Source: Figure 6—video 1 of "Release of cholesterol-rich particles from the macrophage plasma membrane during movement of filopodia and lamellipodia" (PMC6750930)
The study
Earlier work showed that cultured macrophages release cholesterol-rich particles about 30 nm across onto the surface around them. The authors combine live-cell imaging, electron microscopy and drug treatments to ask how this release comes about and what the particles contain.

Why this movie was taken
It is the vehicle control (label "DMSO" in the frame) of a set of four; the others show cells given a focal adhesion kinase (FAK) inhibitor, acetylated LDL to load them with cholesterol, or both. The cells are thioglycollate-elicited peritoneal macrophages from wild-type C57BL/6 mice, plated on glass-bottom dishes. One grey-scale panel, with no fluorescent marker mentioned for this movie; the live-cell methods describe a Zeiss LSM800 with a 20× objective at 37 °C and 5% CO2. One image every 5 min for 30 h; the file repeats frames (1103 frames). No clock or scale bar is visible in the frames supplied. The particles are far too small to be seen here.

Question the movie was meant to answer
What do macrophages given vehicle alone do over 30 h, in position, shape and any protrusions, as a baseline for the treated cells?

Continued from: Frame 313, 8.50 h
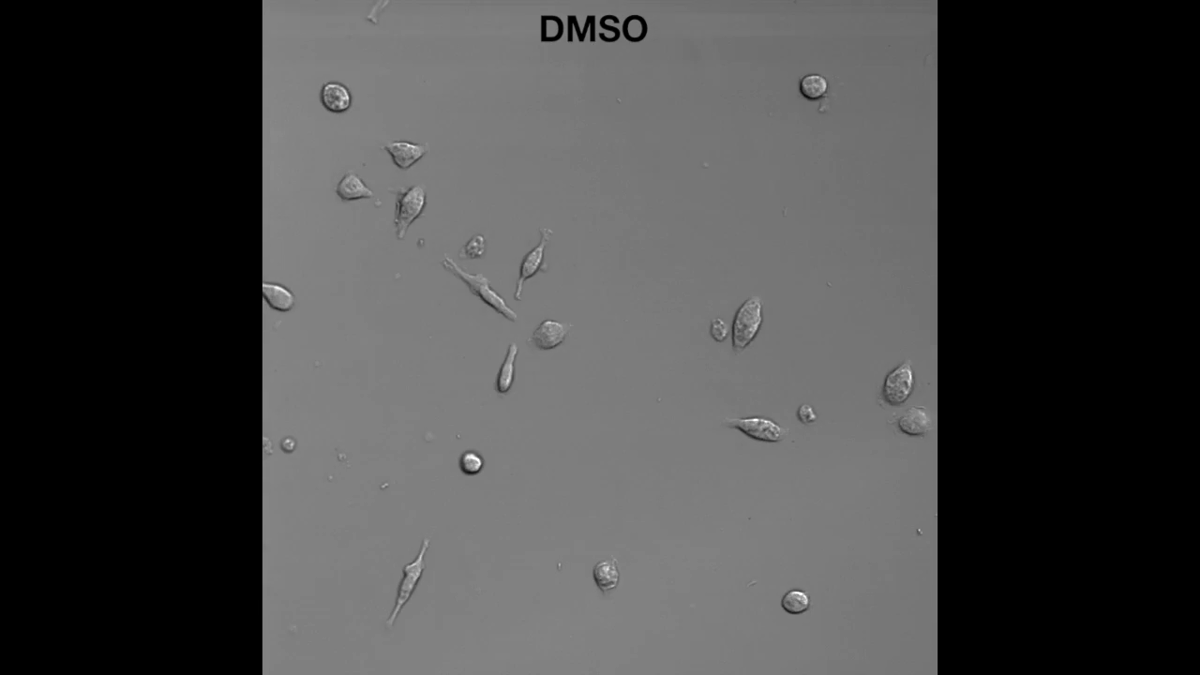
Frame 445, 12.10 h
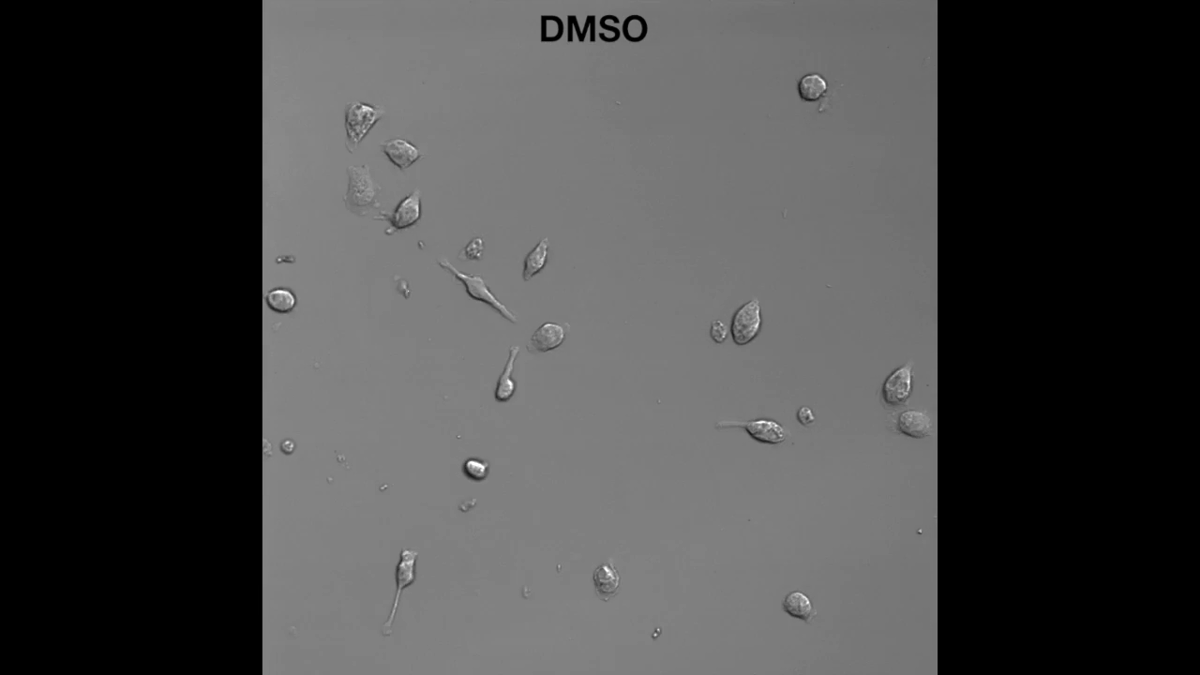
The round granular macrophage above the upper cluster goes from resting to moving and spreading. From about 8.8 h it shifts some two-thirds of a cell diameter toward its neighbours, beginning while still rounded, then flattens from about 9.7 h and tapers into a triangle with many vacuole-like structures by 12.10 h. New integrin contacts probably let actin push its margin outward; attraction to its neighbours is a guess. One of these flattens into a thin granular sheet that is still extending at 12.10 h, favouring active spreading over loss of cell contents.

Elsewhere, contraction prevails. The small spindle cell above the band cell withdraws its lower process first, then its upper flare. The lower elongated cell gathers its bulk near its upper end but leaves a long, thin process still reaching the other. The horizontal spindle cell similarly draws out its tail as its body edges away, so rear release lags.

The shuttling cell keeps cycling without travel, so this is sustained behaviour. The death remnants remain without visible engulfment.

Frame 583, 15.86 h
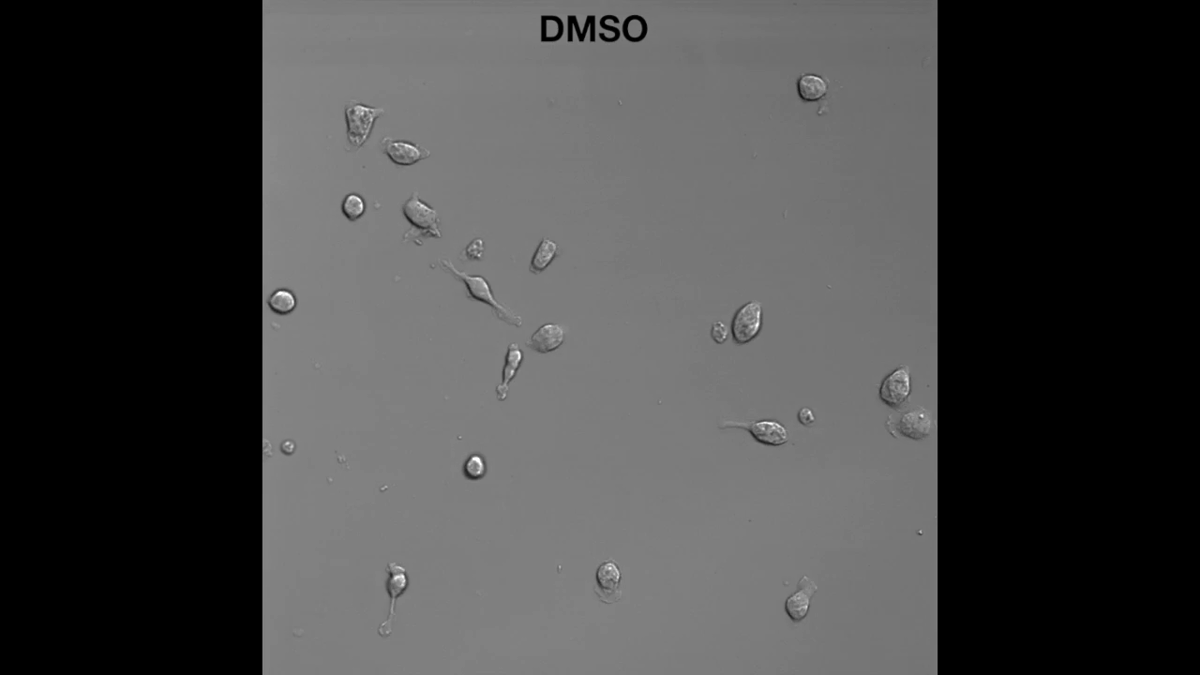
The flat granular macrophage in the upper cluster loses its spread state. Its sheet narrows by 12.72 h, becomes a spindle by 13.35 h and is round and tall from 14.60 h onward. It doesn't bleb or fragment, so this is probably contraction with loss of integrin contacts rather than death. Its earlier spreading was therefore transient. The triangular newcomer nearby stays spread but has stopped travelling.

The compact macrophage low on the other side of the field goes the opposite way. It first ruffles at its lower margin, elongates by 14.60 h, then extends a broad process from its opposite side from about 15.0 h. Its protrusive front has probably reversed, though its body has barely moved.

The shuttling cell slows. It still reaches both ends until a last low bulge at about 13.5 h, then keeps its bulk toward the upper end in every image from about 13.9 h, above a thin stalk whose foot still ruffles. The contractions that threw its body across have probably become rarer or weaker, while both tips stay attached. The lower elongated cell withdraws its upper end while its lower foot holds, shifting its body slightly toward that anchor. The death remnants remain unengulfed.

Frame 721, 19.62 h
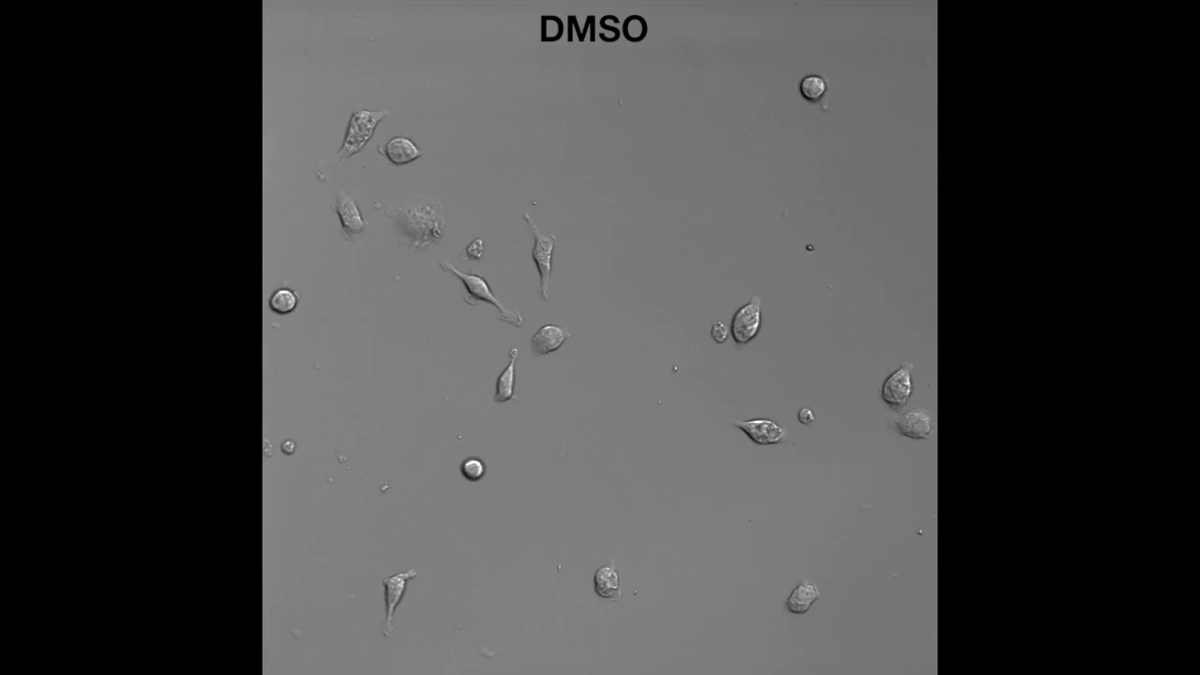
Several contracted macrophages in the upper cluster regain a spread shape. The oval cell with ruffles at one end flattens into a thin granular sheet between 16.49 and 17.11 h; its margin keeps changing afterward, favouring active spreading over a dead, emptied cell. Its tall, round neighbour becomes a teardrop, flattens by 18.99 h and then narrows, so its earlier rounding was reversible. The compact cell beyond the death remnant sends out three processes, then withdraws one to become a spindle. Renewed integrin contacts probably let actin pull these cells out, but their bodies barely travel.

The shuttling cell's bulk is back low by 18.99 h, so its cycling had not stopped. The lower elongated cell does the same, swinging low by 18.37 h and back up by 19.62 h; its earlier shift toward the lower foot was therefore part of shuttling. The triangular newcomer stretches out a long process only after 18.99 h, while the horizontal spindle cell shortens its tail without advancing.

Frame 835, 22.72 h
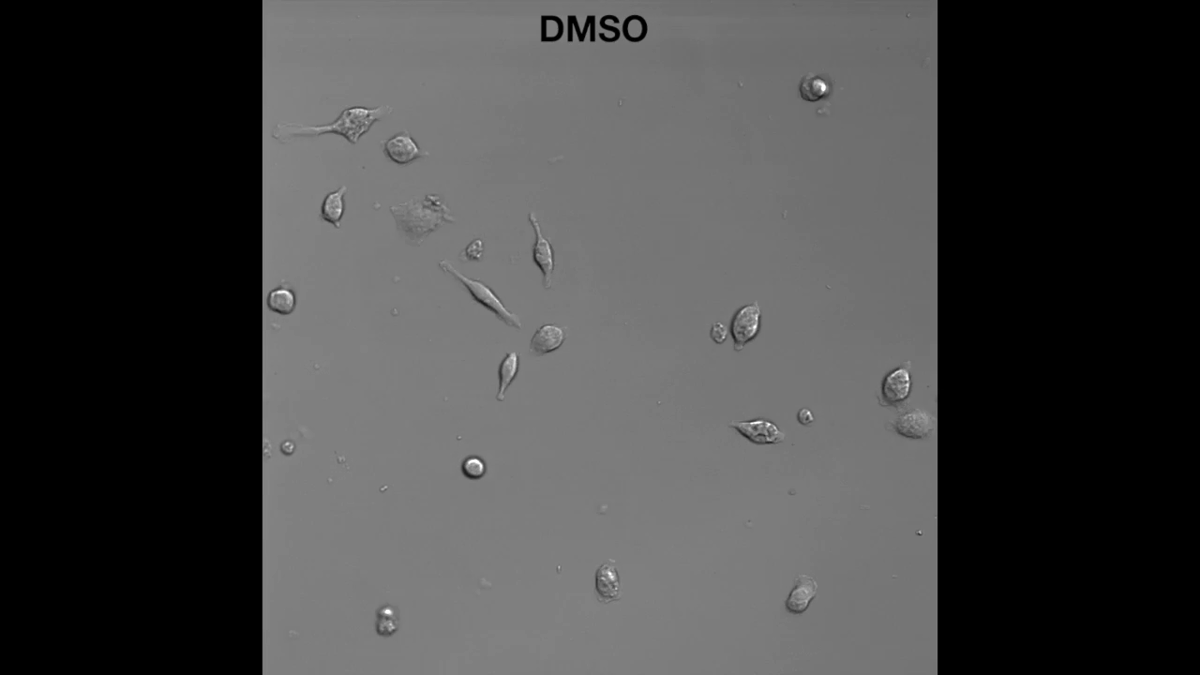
The lower elongated macrophage, until now a persistent shuttler, dies. Its bulk gathers at the upper end by 20.14 h and is back low as a compact body by 20.65 h, so it was still contracting and attached. By 21.17 h it has broken into blebs, then shrinks to a small lobed remnant by 21.69 h. This fits apoptosis, in which caspases typically drive actomyosin blebbing; the trigger is unknown, and no neighbour clears the remnant.

The triangular newcomer withdraws its earlier long process by 20.65 h, then extends another in a new direction from 21.17 h. That process keeps lengthening while the body barely moves, so the cell has repolarised without migrating. Its smaller neighbour flattens again, narrows to a spindle by 21.17 h and is compact by 22.21 h without blebbing, probably another reversible loss of adhesion. The thin granular sheet stays spread.

The shuttling cell below the band cell swings from low to a ball at its upper end, then recentres. The isolated round cell bulges to one side by 22.72 h, cause unclear.

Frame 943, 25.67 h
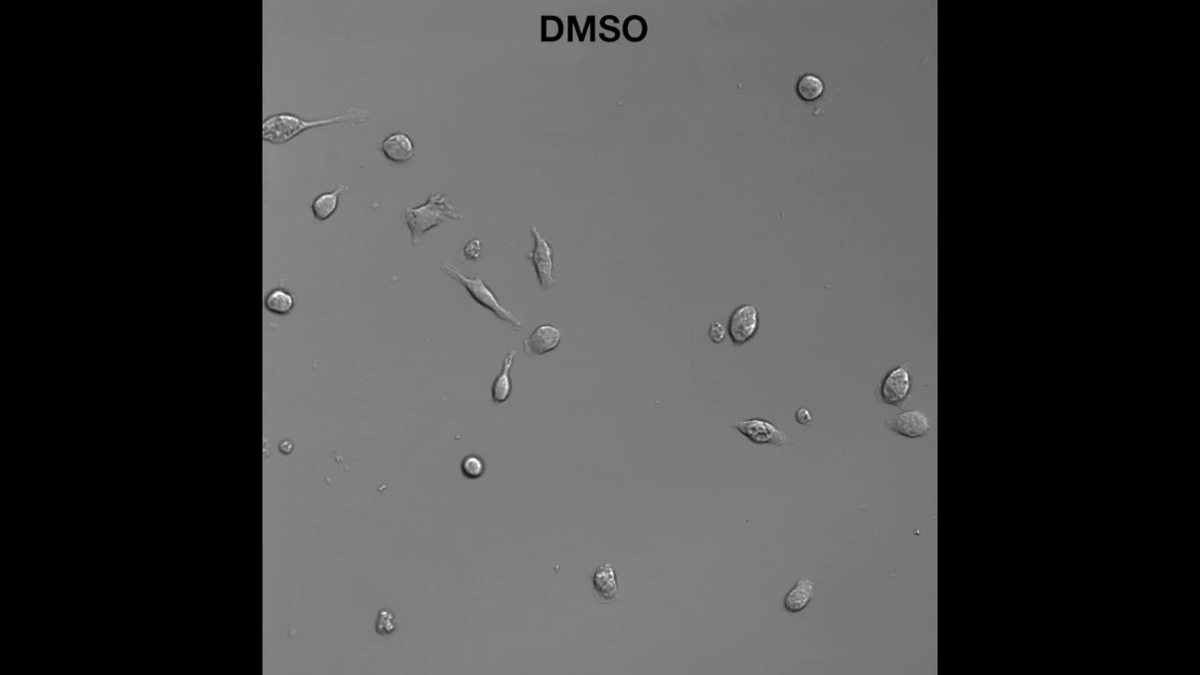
The triangular newcomer moves its body into the long process it had been extending. Its side corner is drawn in and it becomes a spindle by 24.69 h. Then from about 25.2 h the bulk slides toward the far end, covering about half its length in one 5-minute step and roughly a full length within half an hour, leaving a thin, flared tail where it had been. Slow actin-driven extension followed by a fast contraction, probably actomyosin, would explain this, although the tail still holds and the cell may yet swing back.

The thin granular sheet narrows through this interval, with inward-curved edges between persistent points. That fits contraction against remaining adhesions, further evidence that it is alive. Its compact spindle neighbour withdraws its lower tip but keeps the upper process.

The shuttling cell swings down once more, by about 23.3 h, and then keeps its bulk low in every image to 25.67 h, with a slim upper stalk still attached, so its to-and-fro movement has stalled here. The isolated round cell's bulge was transient. The newest death remnant loses its bright lobe and remains unengulfed.

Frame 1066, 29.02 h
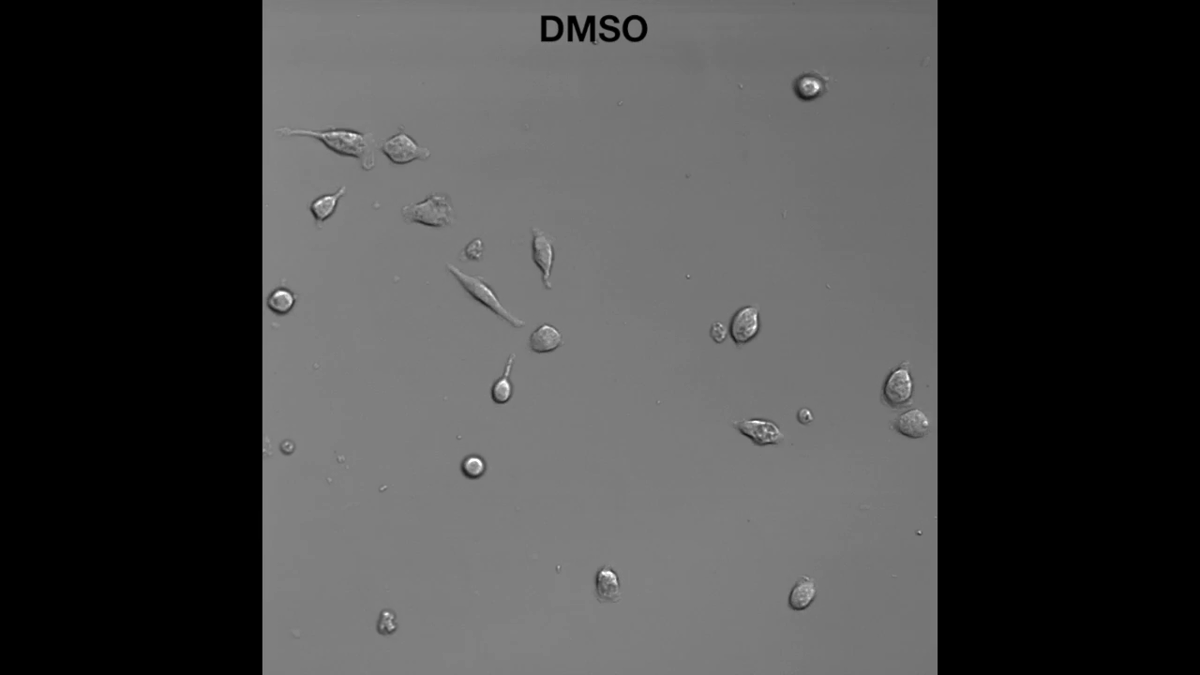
The triangular newcomer's long-held tail finally lets go. By 26.21 h its body has left the field and only a taut, thin process remains in view; by 26.78 h that is gone too, so the fast body shift became real travel, probably once the rear adhesions gave way. A granular macrophage then enters at the same place, with a ruffled front at 28.45 h, and advances about a body length by 29.02 h, trailing a long tail. This is probably the same cell with its polarity reversed, although another cell can't be excluded. Its front lobes end close to the oval macrophage, which had already begun ruffling by 26.21 h and has become angular, so contact need not have caused that change.

The thin granular sheet draws in its pointed corners and becomes more compact, probably as contraction overcomes its remaining adhesions. The shuttling cell is mostly bulged low but spreads along its length at 28.45 h, then gathers low again, so it still contracts without travelling. The isolated round cell stays unspread, and the death remnants remain unengulfed.

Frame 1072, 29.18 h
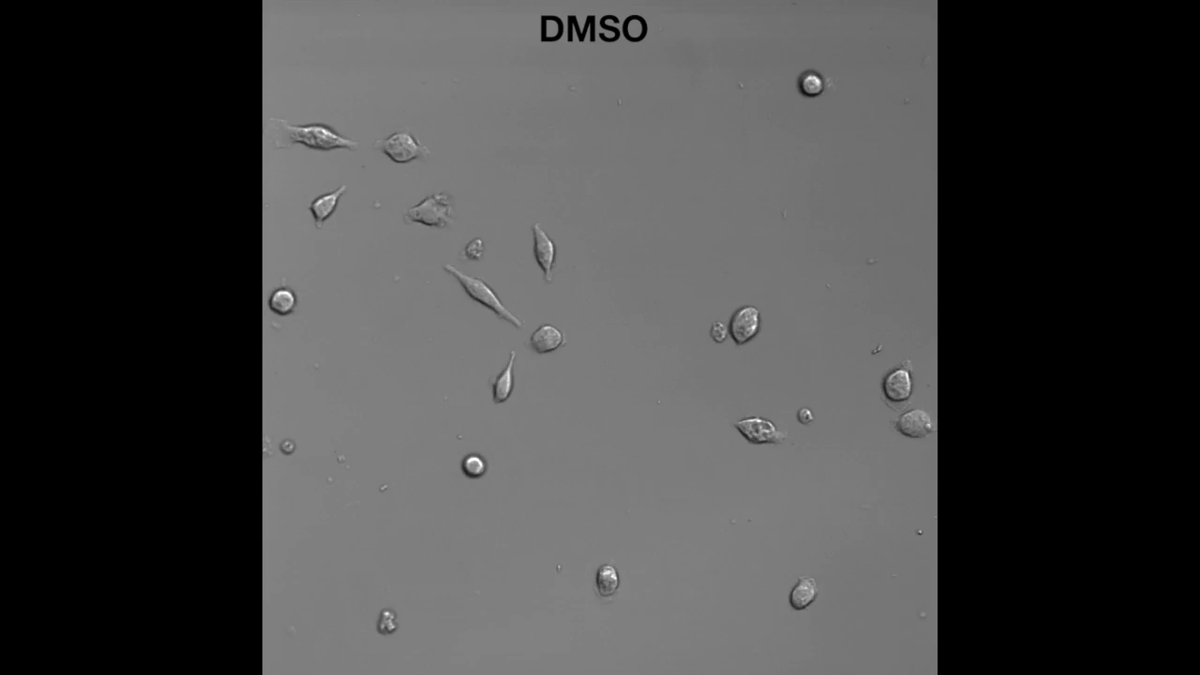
The granular macrophage that had re-entered the upper cluster reverses polarity within minutes. By 29.05 h its long tail has flared into a broad, thin sheet, while the lobes facing the oval macrophage have collapsed. By 29.18 h its body has shifted about half its length back toward the sheet, and its former front has become a tapered tail. Actin assembly has probably switched ends, with actomyosin contraction drawing the body after it. So that tail was not just a lagging rear, and the earlier advance was short-lived. Repulsion from the oval cell is possible, as in contact inhibition of locomotion elsewhere, but no clear contact is visible. The oval cell reworks its opposite lobe without moving away.

The shuttling cell stays bulged low until 29.05 h, then spreads into a spindle while both ends hold, so its contractile cycle continues. The band cell stays in place. The round cell far from the cluster loses its rim folds without blebbing, so it is probably contracting rather than dying.

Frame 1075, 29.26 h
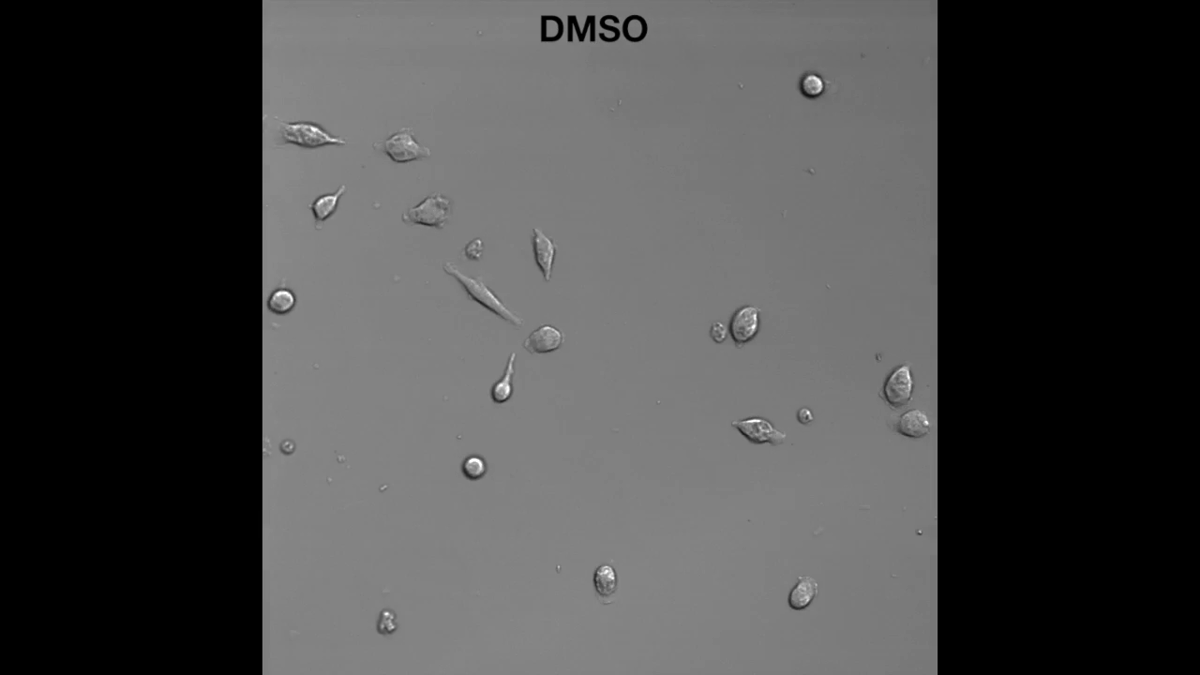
The granular macrophage in the upper cluster continues its reversal by drawing in its new rear. Its tapered tail shortens toward the body while the body moves a little farther toward the thin sheet, so this is net travel, not just internal redistribution. The sheet has now reached the edge of the field, so whether it is still advancing cannot be judged; the body is closing on the part that remains in view. The distance to the oval macrophage grows, but that cell only enlarges a blunt lobe on its far side and stays put, so mutual repulsion remains a guess.

The shuttling cell contracts again: its spindle shape gathers into a tall, smooth ball at the lower end, leaving a thin stalk whose tip still holds. Its rounded neighbour pushes a small veil into the gap between the stalk and the band cell, without clear contact. Elsewhere, the upper cell of the pair at the field's edge withdraws its ruffled tip. Such brief probing remains the vehicle baseline.

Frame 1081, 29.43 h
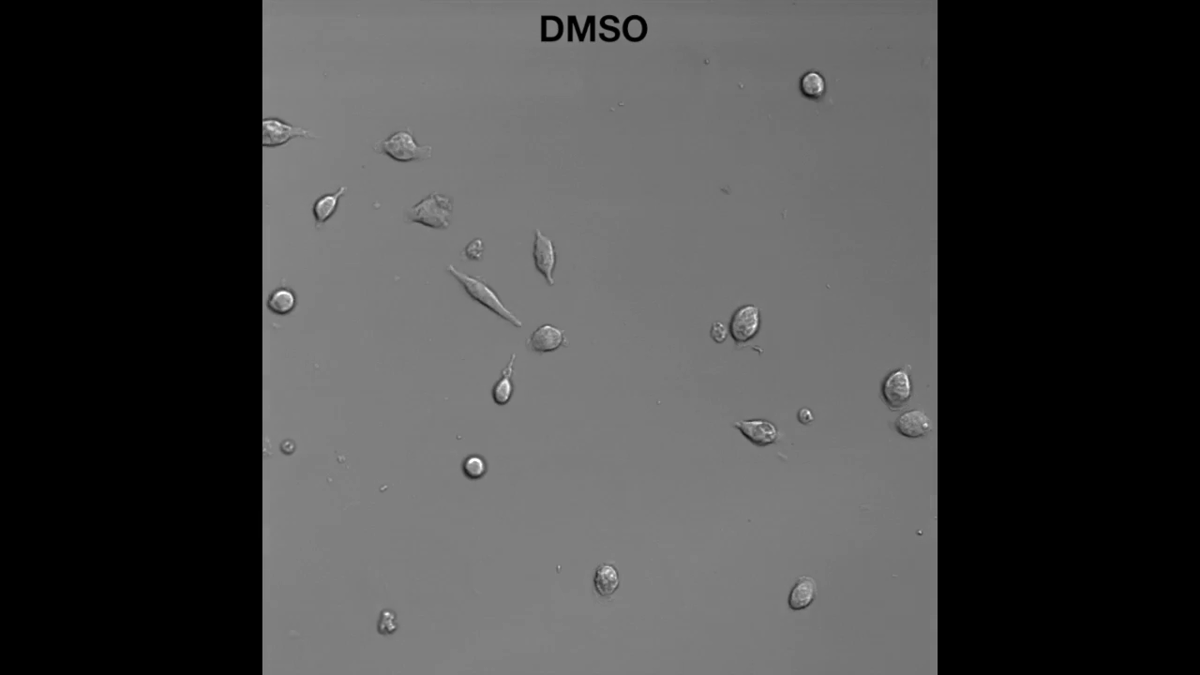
The granular macrophage in the upper cluster keeps migrating away from the oval cell, so its reversed polarity has now lasted through several steps. By 29.37 h its tail has collapsed into a compact body with only a faint strand behind it, probably a retraction fibre. By 29.40 h the body is partly out of the field and trails a thin tapered process again, either a rear adhesion holding as the body advances or a new protrusion along that strand.

The oval cell's far lobe lengthens into a thin flap without travel, and the thin granular sheet widens a little, so its contraction is still reversible. The shuttling cell loosens from a ball to a spindle, then a teardrop with swellings along its stalk, probably cytoplasm squeezed through a still-anchored process.

The horizontal spindle cell withdraws its flared end. A slender fragment lies beyond it, but similar ones appear far from any cell, so debris is likelier than a deposit.

